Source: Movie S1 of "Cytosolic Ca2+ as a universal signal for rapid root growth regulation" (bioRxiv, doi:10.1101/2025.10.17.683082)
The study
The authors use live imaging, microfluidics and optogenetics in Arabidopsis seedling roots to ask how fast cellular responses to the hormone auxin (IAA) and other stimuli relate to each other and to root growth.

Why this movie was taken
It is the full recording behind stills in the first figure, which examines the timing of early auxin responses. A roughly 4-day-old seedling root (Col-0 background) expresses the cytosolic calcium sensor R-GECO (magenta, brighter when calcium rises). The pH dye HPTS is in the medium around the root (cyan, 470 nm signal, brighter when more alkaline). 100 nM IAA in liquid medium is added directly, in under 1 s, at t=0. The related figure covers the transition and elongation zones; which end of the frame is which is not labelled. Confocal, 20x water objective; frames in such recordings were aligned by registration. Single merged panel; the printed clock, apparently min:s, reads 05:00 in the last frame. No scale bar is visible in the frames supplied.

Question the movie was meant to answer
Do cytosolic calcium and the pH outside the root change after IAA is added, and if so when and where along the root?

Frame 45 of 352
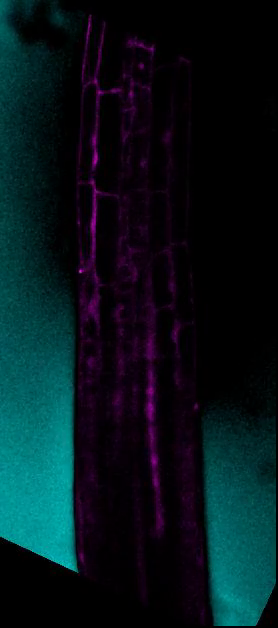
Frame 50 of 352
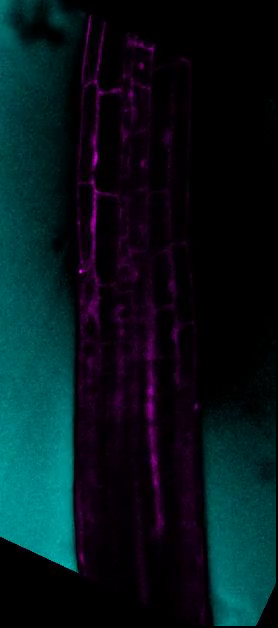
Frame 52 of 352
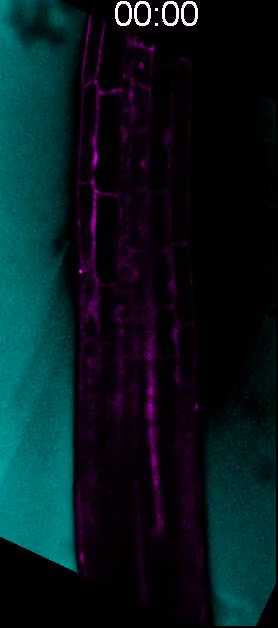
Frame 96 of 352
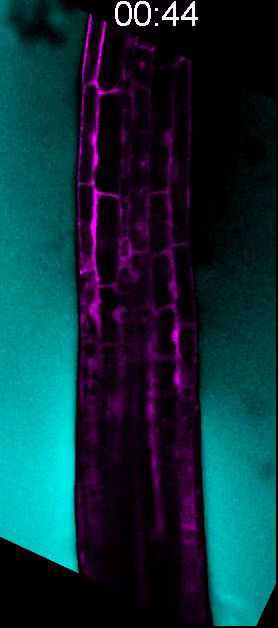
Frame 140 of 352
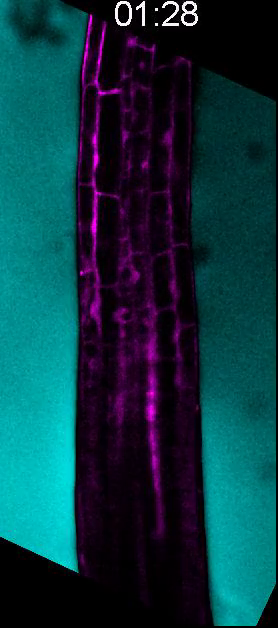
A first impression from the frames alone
Calcium enters the inner tissue late and seems to spread both tipward and shootward from the early elongation zone. Frames: outer transition-zone files peak at about 22-25 s. Inner files beside the early elongating cells are half-way up at about 25-35 s, the inner strip at about 58-70 s (later toward the tip), with its peak at 75-80 s; more shootward inner cells also lag. Knowledge: after IAA injection into a root hair, a calcium wave crossed the root and ran tipward in the stele (PMC5862985). Inference: here, with auxin added to the whole outside, the early elongation zone may be an entry gate from which IAA or a relayed signal runs along inner tissue. A tilted section or uneven delivery could mimic the path.

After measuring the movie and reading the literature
Auxin's calcium signal reaches inner root tissue late
In this one root, auxin added to the bath raised calcium in most of the outer cell layers within about 11-25 seconds, but in the central inner cells only after about 35 seconds beside the youngest elongating cells and 50-105 seconds nearer the tip and nearer the shoot; whether a signal travels along the inner tissue cannot be told from one optical plane.

First, what cannot be tested here: there is one root, one optical plane, no tissue marker, no tracer and no mock recording. Cause and route are therefore open.

Auxin poured around an Arabidopsis root reaches its surface at once, so calcium timing in deeper cells shows how the response gets inside. The first reader said that inner cells respond late, first beside the early elongating cells, then both tipward and shootward.

The timing is there. Inner tissue reached half its rise later than both outer files in 37 of 38 bins; the exception is high in the left inner column. Outer transition-zone files did so at 11-19 s. In the central column the inner cells took 33-38 s beside the early elongation zone, 60-73 s in the transition-zone strip and 88-106 s in the upper elongation zone. This V appears in 7 of 7 neighbouring columns by half-rise, with or without removal of light from outer cells, and in 6 of 7 by two stricter measures. Both failures are on the shootward side. The columns are close together and are not independent cells. Strip width and pattern argue against a focus jump during the rise.

'Spread' is weaker. Over about 110 pixels of strip the rise is nearly simultaneous, 59-64 s, then steps to 72-74 s and becomes irregular. A lag fit that recovers implanted delays finds no significant gradient there. At the published stele speed a wave should have taken roughly 25 s, if a pixel is about a micrometre (my assumption). The shootward leg is partly shared by the outer cells and, in the left inner column, is unclear relative to the slower outer file.

My best reading, inferred and not shown, is radial entry with a delay that depends on zone and tissue. A relay from an early-elongation gate remains possible. So does a tilted section, because cells compared at different levels look like different tissues.

The source paper reports calcium starting in the transition zone and spreading both ways, but quantifies epidermis and cortex. Its stills show the late strip without comment, and its averages are not split by tissue. Nearest in print are an inward-then-tipward wave after injection and slow vascular calcium after applied auxin. What is left as new is the uneven inner delay along this one root.

No other supplied movie has a calcium sensor. The deciding test is fast volumetric ratiometric imaging with endodermis and stele markers, asking whether inner onset still forms a V at fixed tissue and depth.

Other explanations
(1) Early elongation zone as gate, with relay both ways along inner tissue: 25%. FOR: tipward side of the V in 7 of 7 columns by all five measures; later step low in the strip. AGAINST: flat strip; at the published stele speed of 1.56 cm/h (4.3 um/s), assuming about 1 um/px, 110 px should cost about 25 s, and no more than about 5 s of spread (59-64 s) was seen; shootward side fails in 1 of 7 columns by two measures and is unclear in left inner relative to the slower outer file. Fast conduction inside one long cell with pauses at cell ends would escape the speed objection.
(2) Oblique section or change of tissue along the column as main cause of the V: 20%. FOR: vacuolated cells with cross walls at y 190-320, a continuous strip below. AGAINST: in-section root width changes little (113-117 px at y 110-260, 121-127 px at y 360-460), a weak test near the midplane. Not excluded.
(3) Uneven delivery, and scatter, focus, registration or bleaching, together 5% as main cause. Uneven delivery may matter at the upper right, but both flanks of the strip fire at 12-19 s. Scatter makes small early shoulders; removing it leaves the V.

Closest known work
Nearest: PMC5862985 (passages read): IAA injected into one root hair; a calcium wave crosses the root within two minutes (0.5 cm/h), then runs tipward in the stele at 1.56 cm/h. Same: R-GECO1, inward then tipward order. Differs: one injected cell, root-hair zone; no shootward leg in the passages read.
PMC6650080 (passages read): 10 uM NAA applied; calcium rises in lateral root cap, epidermis and vasculature, wild-type vascular maximum at 120 s. So slow vascular calcium after external auxin is in print. Differs: NAA, FRET sensor, no map of inner onset along the root in the passages read.
PMC7503278 (passages read): cell-type GCaMP3 lines; endodermis and columella lines respond later and lower to control solution. ATP, glutamate, aluminium and salt, not auxin.
PMC10414970 (passages read): AUX1-AFB1-CNGC14 surface pH profile; no inner calcium timing in the passages read.
PMC6814746 (passages read): nuclear calcium spikes during growth; different.
PMC10286661 (abstract opening only): eATP calcium waves.
Left as new: only the uneven inner delay along the root under bath auxin, earliest at the early elongation zone, in one root.

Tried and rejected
Bleed-through from outer files (removed by non-negative fit; V stays in 7 of 7 columns by half-rise, 6 of 7 by 20% rise). Focus jump (strip width, centre and fine pattern). Registration drift (corrected). Repeated frames (none). Smooth slow wave down the strip (not found; method recovers implanted shifts).
Measurements against the reading: flat strip; irregular timing and falling F/F0 below y 480, with half-rise back to 67 s at y 502 and 56 s at y 527; outermost column nearly flat between apex and upper zone (28 against 35 s raw), with steepest rise 26 against 29 s; shootward exceptions at offset -26 by steepest rise (30 against 30 s) and at offset -8 by 20% rise after bleed removal (7 s, signal-to-noise 4.9); one inner bin earlier than the right outer file (all). A separate abrupt rise at x 133-140, y 380-420 near 125 s is unexplained and was left out of the strip timing; the fine pattern of the strip drifts to 0.70-0.83 by 100-250 s, so slow focus or structural change later in the movie is not excluded.

